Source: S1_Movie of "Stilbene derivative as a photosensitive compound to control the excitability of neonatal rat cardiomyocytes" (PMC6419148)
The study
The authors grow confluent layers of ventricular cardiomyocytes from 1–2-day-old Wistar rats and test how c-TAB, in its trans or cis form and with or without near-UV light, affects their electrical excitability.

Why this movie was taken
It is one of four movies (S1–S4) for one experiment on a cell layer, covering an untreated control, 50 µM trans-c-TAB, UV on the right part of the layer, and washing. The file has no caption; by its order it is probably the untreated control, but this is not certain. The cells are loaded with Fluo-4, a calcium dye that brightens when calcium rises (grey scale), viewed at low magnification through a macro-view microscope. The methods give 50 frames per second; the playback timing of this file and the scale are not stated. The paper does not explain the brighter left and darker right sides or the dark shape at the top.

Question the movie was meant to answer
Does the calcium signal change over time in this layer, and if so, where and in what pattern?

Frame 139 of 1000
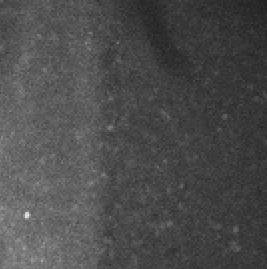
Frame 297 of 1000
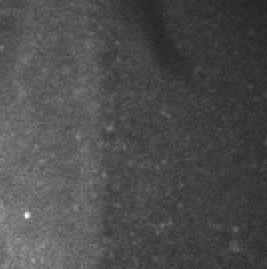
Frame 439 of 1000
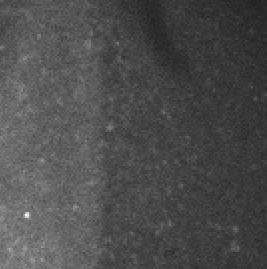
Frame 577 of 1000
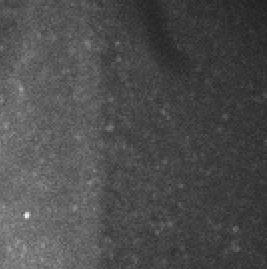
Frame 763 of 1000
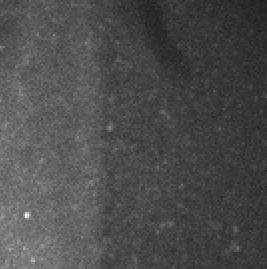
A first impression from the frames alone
Block at the strip after the longest rest, so simple refractoriness does not explain it. The strip fails in the third and sixth waves but fires in the fourth and fifth. The sixth wave follows the longest pause (192 frames between mid-side peaks, against 128-148 otherwise), when the strip had last fired in the fifth wave. Cells still recovering should fail after short rests, not the longest, which weakens the recovery idea in note 6. Inferred alternatives are source-sink mismatch that depends on front shape, block that appears after long rests through slow diastolic depolarisation, or fluctuating coupling at a critical point. The sixth wave also had a different onset geometry, so front angle and rest are confounded.

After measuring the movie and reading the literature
Heartbeat wave sometimes stops at one border
In a sheet of newborn rat heart cells, calcium waves are followed by firing beyond one border only sometimes; the sixth wave was not followed, although the cells beyond had rested longer than before a wave that was, but none of the four longest measured rests was followed by a failure, so long rest is not shown to cause the block.

What came out against the finding comes first. The 190-frame pause before wave 6 belongs to the middle of the layer, not to the strip that fails. Counted from the strip's own last beat, wave 6 arrived after 158 frames, while wave 4 arrived after 230 and was followed by firing. Over S1 and its sister recording S3, rests of at least 182 frames were followed by firing in 4 of 4 waves and rests of 90-158 in 3 of 7. The title's "after the longest rest" is therefore wrong for the strip, and block caused by long rest is unlikely.

The reader's raw observation holds. The top-left strip misses 2 of 7 waves in S1, the third and sixth, with less than 0.1 of a normal beat and no hidden beat before wave 6. The reader is also right that a fixed recovery time cannot explain wave 6: 158 frames failed where 94 and 130 passed. The strip also fired twice about 20-24 frames apart in wave 2, in 12 of 18 blocks against 0 of 72 for single beats. That shows fast recovery of strip cells, not of the border.

S3, a different recording of the same field, repeats the behaviour: 3 of 7 waves missed at steady 134-138 frame intervals. A long pause is thus not needed. All four S3 strip beats follow the near side by 14-18 frames, which fits conduction across a weak border.

The cause is untested. Slow recovery would favour longer rests, but the trend is not significant (p = 0.28 by rank, 0.11 by count) and pools control with drug-labelled data. Front direction differed in S1 waves 1 and 6, and the left corner varied in S3, so front shape remains a live rival. Three S1 strip beats coincide with a separate beating cluster, so some may not be crossings. A late spot in wave 6 that I first read as a fading wave is probably local flicker.

The supplement identifies S1 as control and the bright/dark edge as a screen. Figure 3A shows one map only, and the text read does not describe missed beats. S3's waves conflict with its caption. Intermittent transmission across weak junctions is known, nearest in PMC12787915. What remains is one more example, in one culture, of ordinary borderline conduction.

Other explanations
1. Fixed refractory cut-off. For: w3 has the shortest rest, 90. Against: 158 fails, 94 and 130 pass in S1; double firing within about 24 frames, though that shows the strip, not the border, can recover fast. About 5% as full account of wave 6.

2. Block caused by long rest. For: the long middle-region pause only, 1 event. Against: 4 of 4 rests of at least 182 passed; S3 misses come without a pause. About 5%.

3. Front shape or direction. For: in S1 w1 and w6 the left-corner front ran leftward (103 and 111 degrees against 139-194 for w2, w4, w5), one with late firing and one missing. In S3 only the right-hand onset is constant: the left corner fired with the right in w3 (321 and 321, a miss) but not before the strip in passes w2 and w5 (201 after 197; 619 after 607), so geometry also varied there and S3 is NOT a clean fixed-front test. Against: S1 w3 missed with the usual upward front; S3 w4, w6, w7 share a similar right-hand onset with low left-side signal, yet w6 missed and w4, w7 passed. About 20% as main cause.

4. Strip beats by itself or is driven from outside the view. For: 3 S1 beats (59, 195, 871) lie within 6 frames of a separate cluster beating every 62-74 frames, a match chosen after looking; wave 7 starts there. Against: the S3 14-18 frame following, 4 of 4; no sideways spread for the beat at 59. About 15% for some beats.

5. Artefact. No duplicate frames, other regions beat in the misses. About 2%.

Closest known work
Nearest: PMC12787915 (opened). Rat heart cells on a fibre weakly joined to a paced monolayer follow every second wave, or 20 of 42, with a delay, attributed to too few contacts. Same: intermittent following across a weak junction. Left as new here: only that it is seen across a natural line within a spontaneously beating layer, 2 misses of 7 waves in S1 and 3 of 7 in S3, in one culture.

PMC12477673 (opened): engineered grafts in rabbit heart follow at 2:1 to 4:1, one Wenckebach-like case; no gap junctions.

PMC6438583 (opened): neonatal rat layers with many non-conducting cells show fixed block lines and source-sink mismatch; no wave-by-wave pass/fail series in the passages read.

PMC4452796 (opened): unstable spontaneous rhythm and shifting origins in these layers.

Abstracts only: PMC5874259, PMC13441843.

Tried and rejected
- Hidden strip beat before wave 6: none.
- Late wave-6 bump as decremental conduction: withdrawn; two small spots, one of which flashes independently in S3.
- Doublet in "most" 12-px blocks, judged by eye from a check: corrected to 15 of 36; 12 of 18 at 18 px.
- S3 as fixed-front pacing: withdrawn; left corner varies between waves.
- Significant rest effect: not found (p 0.28, 0.11, 0.17).
- Wenckebach lengthening: S1 right-side delay grows w4 to w5 but S3 does not.
- Driving amplitude: S3 passes 2.12-2.40%, misses 2.06-2.18%, overlapping.
- Outside cluster as driver in S3: peaks detected too sparsely to test.
- S4 as repeat: 201 frames, one wave.

